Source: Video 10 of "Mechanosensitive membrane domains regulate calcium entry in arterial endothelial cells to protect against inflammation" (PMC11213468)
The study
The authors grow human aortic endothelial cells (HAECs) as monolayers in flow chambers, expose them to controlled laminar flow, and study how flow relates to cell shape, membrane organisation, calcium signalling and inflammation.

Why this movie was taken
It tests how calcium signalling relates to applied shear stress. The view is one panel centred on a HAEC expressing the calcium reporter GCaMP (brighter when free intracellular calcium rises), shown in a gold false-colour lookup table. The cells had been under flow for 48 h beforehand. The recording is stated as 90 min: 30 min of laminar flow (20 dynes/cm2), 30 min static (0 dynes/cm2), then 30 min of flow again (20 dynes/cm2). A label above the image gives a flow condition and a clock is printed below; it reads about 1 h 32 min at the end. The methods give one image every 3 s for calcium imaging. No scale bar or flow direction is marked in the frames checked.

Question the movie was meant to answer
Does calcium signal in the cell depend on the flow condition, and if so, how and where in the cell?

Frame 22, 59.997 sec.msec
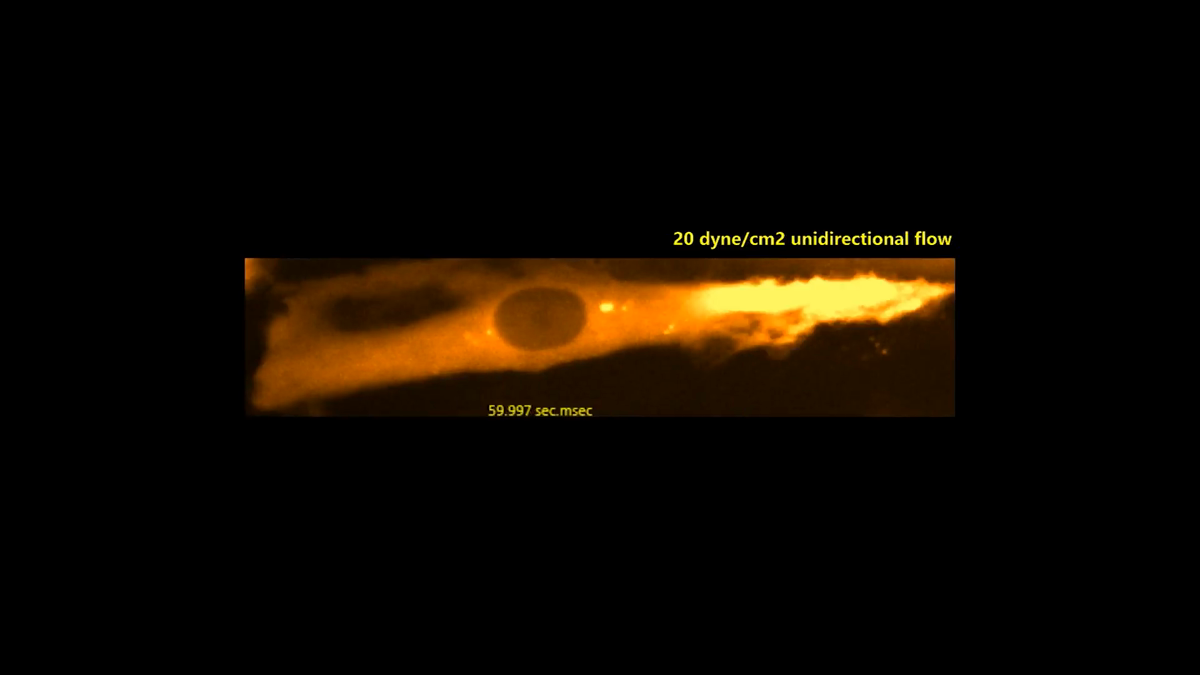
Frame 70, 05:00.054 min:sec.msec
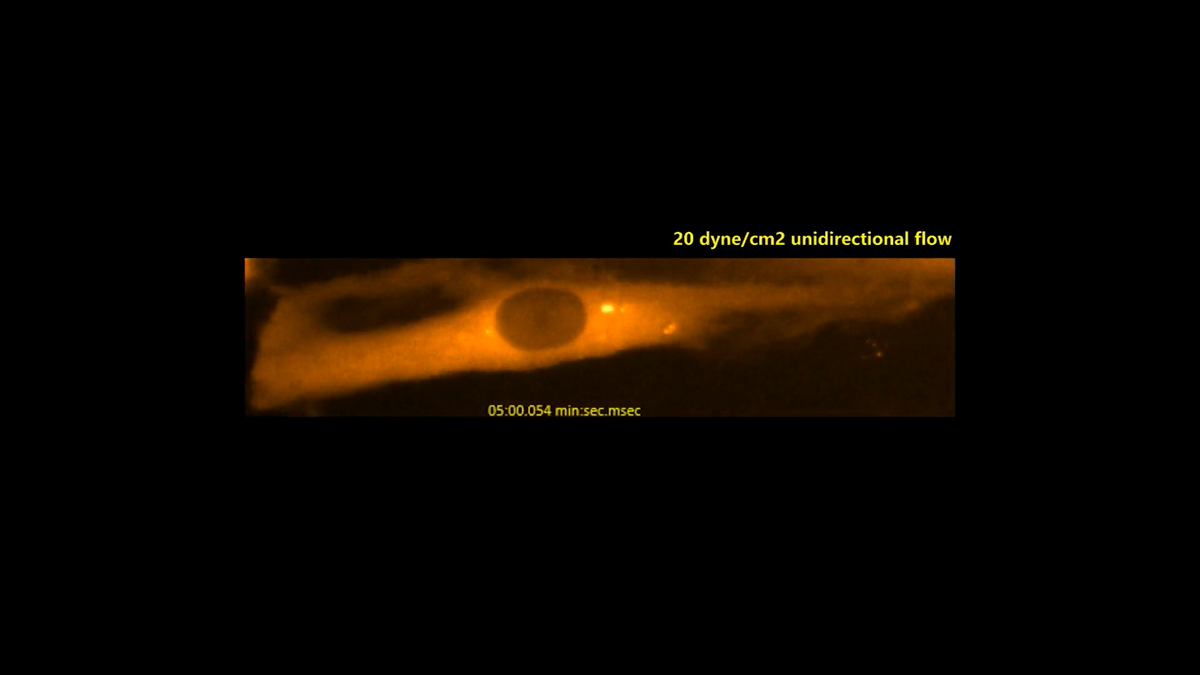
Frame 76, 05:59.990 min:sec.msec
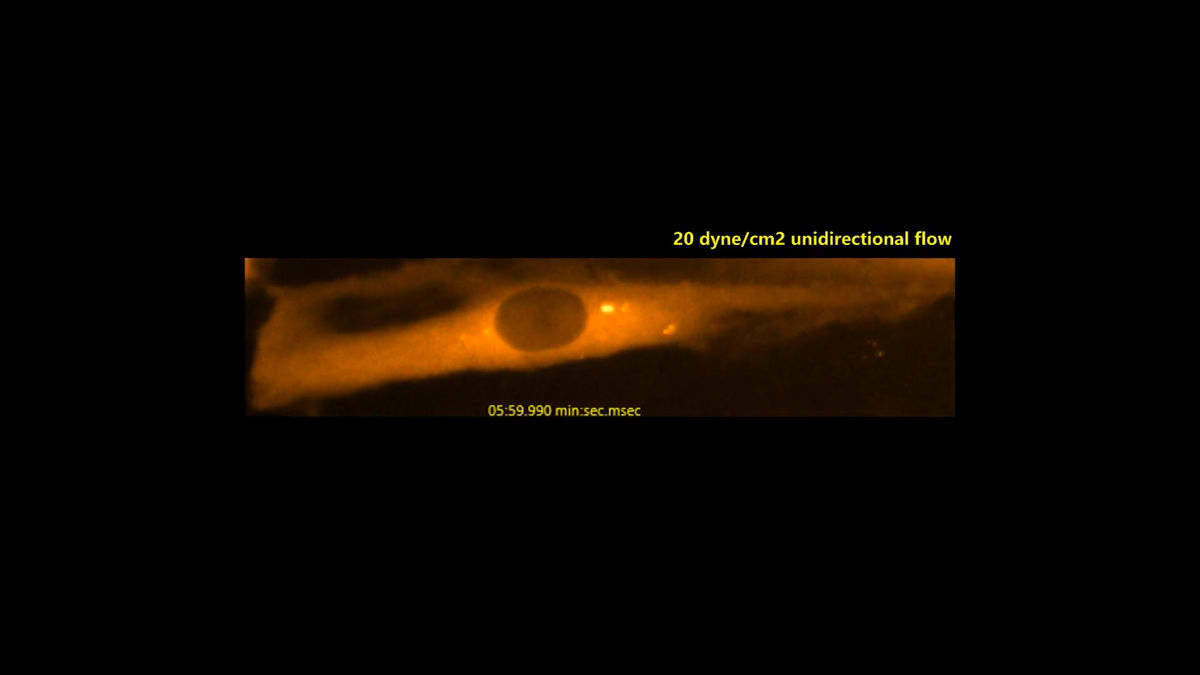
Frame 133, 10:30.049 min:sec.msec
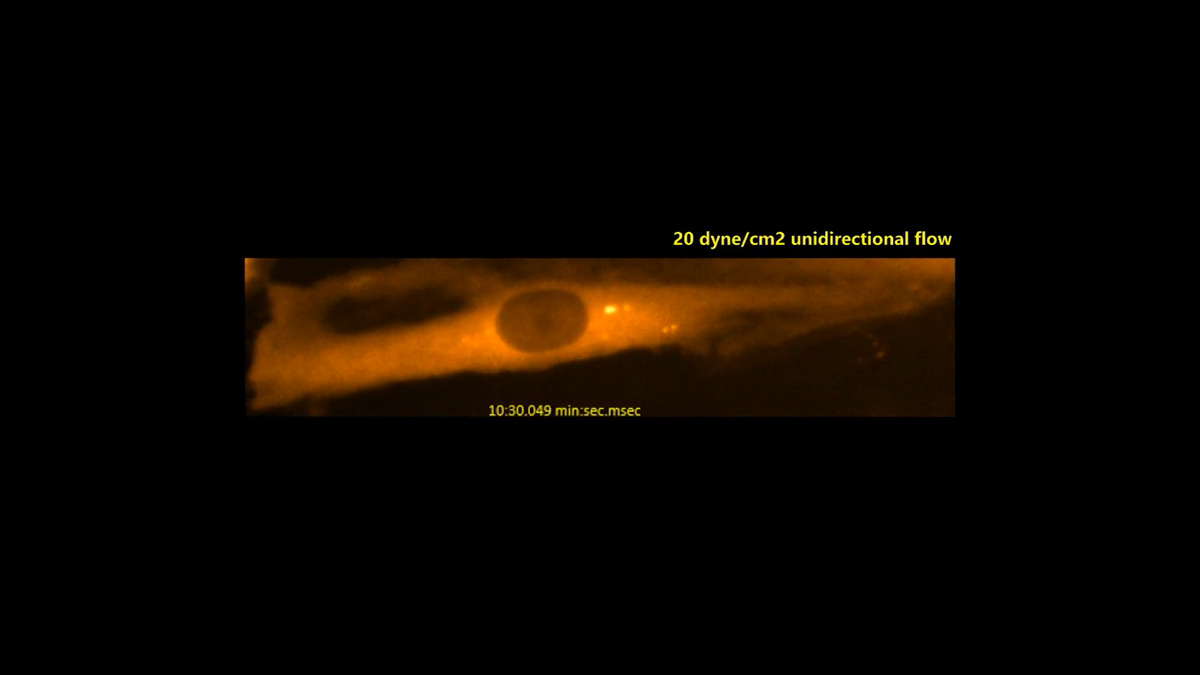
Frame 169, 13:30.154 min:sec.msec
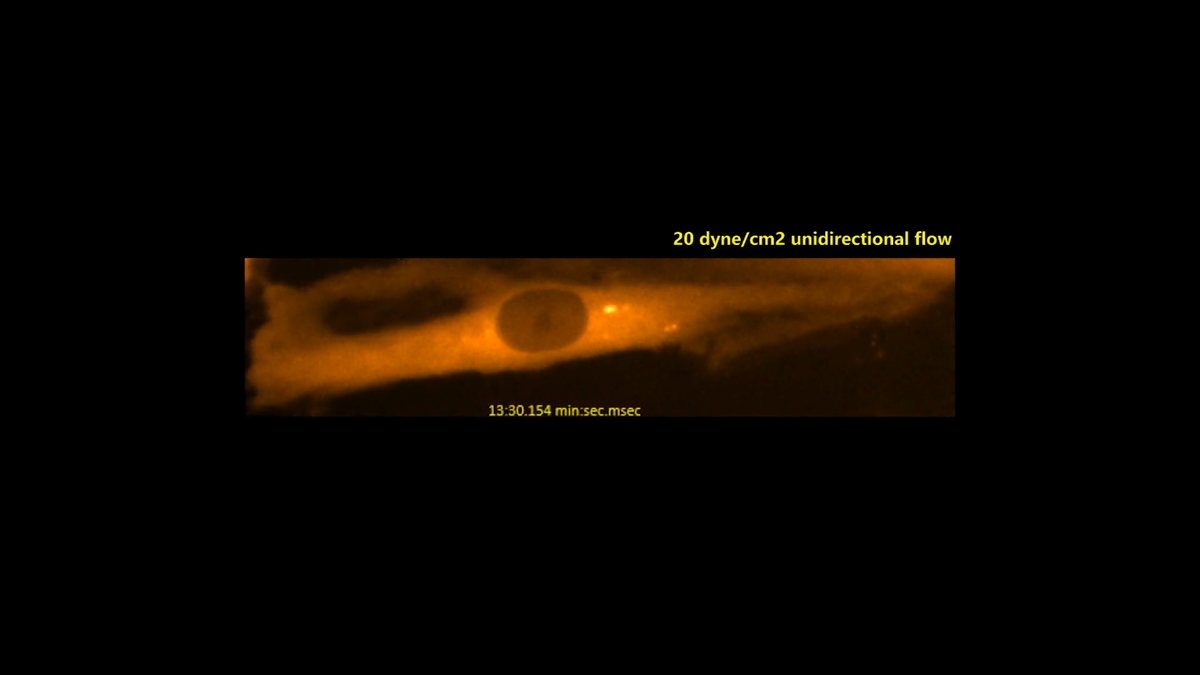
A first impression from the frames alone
Calcium bursts are confined to one arm and were caught only under shear, but the evidence from strong bursts alone is modest. Frames: seven clear GCaMP bursts in the arm under 20 dynes/cm2 (about 1:00, 5:30, 11:00, 28:00, 1:03:00, 1:14:00, 1:28:59) and none in about 61 static images. The broad end never fires. Inference: about 123 of 184 images were under flow, so if bursts were independent of flow, all seven would fall in flow by chance about 6% of the time. Adding the eight smaller rises gives about 0.2%, but those are harder to detect in the dimmer static images. The renewed burst in the same arm about 2.5 min after flow returned is the strongest support. Known from other work: endothelial shear sensing uses mechanosensitive and ATP-gated channels.

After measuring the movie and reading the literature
Calcium bursts need flow: already the paper's point
In this one vessel-lining cell, short calcium bursts were caught in 15 of 125 images with flow and 0 of 60 without, always toward one tapered end, which is what the source paper already reports and plots at ten times finer time sampling.

What could not be tested comes first: the 3 s recording is not available, this is one cell, and the order of flow and static was fixed. Within those limits the observation holds, and it is the result the authors made the movie to show.

Each picture is held for about six movie frames, giving 185 images about 30 s apart, 125 with flow and 60 without. Measuring the tapered arm against the broad end, seven images rise more than 20%, at the times the reader listed, from +28% to +190%. At a 5% threshold there are 15 events in 125 flow images and 0 in 60 static images; at 3% there are 19 and 0. Dimmer static images could hide bursts, so flow events were imposed on them. Strong bursts are recovered in 60 of 60; weak ones less surely, down to 33 of 60 in the harshest test at 5%, but at least 58 of 60 at 3%. The strong bursts alone give p=0.061, and the p=0.002 for 15 assumes independent events.

In 12 of 12 inspected events the nucleus and broad end change by at most 1.6%. 'Confined to one arm' needs softening: one burst raises the zone beside the nucleus by 17% and three others by 6-8%. The picture also dims in static and steps up at restart; empty background does too, so that is not local calcium.

Video 3 shows repeated large bursts, 9 of 10 near its outlined downstream end, under the same flow. Static patterned cells in Video 11 show only smaller patches; the largest viewed is a moving edge, and the rest were not inspected. No opened movie repeats the flow-stop-flow switch.

The paper states that oscillations were observed only with laminar flow. Figure 3C plots a flat static period and a tall spike at about 60 min on restart, which this movie misses; the apparent 2.5 min delay is a sampling effect. Supplemental Figure 4D shows 67 cells: a minority are strongly active in flow and re-flow, and no static row is clearly active. Across cells, 23-36% of active ones fire upstream.

Seen: dependence on flow in this cell. Untested here: mechanism. The authors' drugs point to TRPV4 entry, but stopping flow also removes transport of soluble factors. Rundown does not explain recovery, though re-flow bursts are weaker. Earlier work found shear-triggered entry at caveolae that spreads cell-wide. The finding is real and already published in the source; nothing biological is left as new.

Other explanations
1. Missed static bursts because of 30 s sampling or dim display. Strong injected bursts recovered 60/60, and the paper's 3 s trace has no visible static spike. Small ones less secure. About 3%.
2. Chance from few events. For: p=0.061 with seven. Against: p=0.002 with 15, and the 67-cell static panel has no clearly active row. About 2%.
3. Rundown, bleaching or phototoxicity. For: weaker re-flow bursts. Against: bursts return after static. It may shrink later bursts; about 3% as the cause of static silence.
4. Loss of a flow-carried factor (ATP, serum component, heat) rather than force. Stopping flow changes both and no test here separates them; the paper's channel and cholesterol work does not either. About 15-20%; compatible with 'flow is required'.
5. Focus or brightness step mistaken for calcium. The step is real and global, but it is not counted, and bursts leave nucleus and broad end nearly unchanged. Rejected.

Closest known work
PMC11213468 (source, passages and figures opened): same finding, same movie, same comparison, finer sampling and 67 cells. Left as new: nothing on the biology; only a sensitivity test of this movie.
PMC6297820 (passages opened): shear triggers Ca2+ influx at caveolae-rich sites in endothelium through released ATP and P2X4. Same: flow-triggered, begins at a caveolin-rich region. Differs: the wave spreads through the whole cell and is an acute response; here bursts stay toward one end of a 48 h aligned cell.
PMC7948745 (not opened, abstract opening only): shear raises endothelial calcium through Piezo1 then TRPV4.

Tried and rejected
- Global brightness step as a calcium effect: rejected, empty background and nucleus step too.
- Reduced static sensitivity: rejected for strong bursts, only partly for weak ones (33-44/60 in the harshest test at 5%).
- 2.5 min delay after re-flow: rejected, Figure 3C has a spike at about 60 min.
- Static Video 11: the detector gave 54 small patches at 20% (largest 72 blocks) and 5 at 40%. The largest site, viewed, is moving membrane edge; the others were not inspected, so tiny static calcium events are not excluded. The same code on Video 3 finds 10 events at 40%, up to 384 blocks, 9 of 10 near the outlined downstream end.
- Video 12: 104 components at 20% not split before and after agonist, so unused. Video 4: 3 patches of at least 8 blocks at 40%, including a cell that brightens throughout, which shows calcium-like brightening is not always one-ended at low flow.
- First multi-movie detector returned nothing and was replaced.

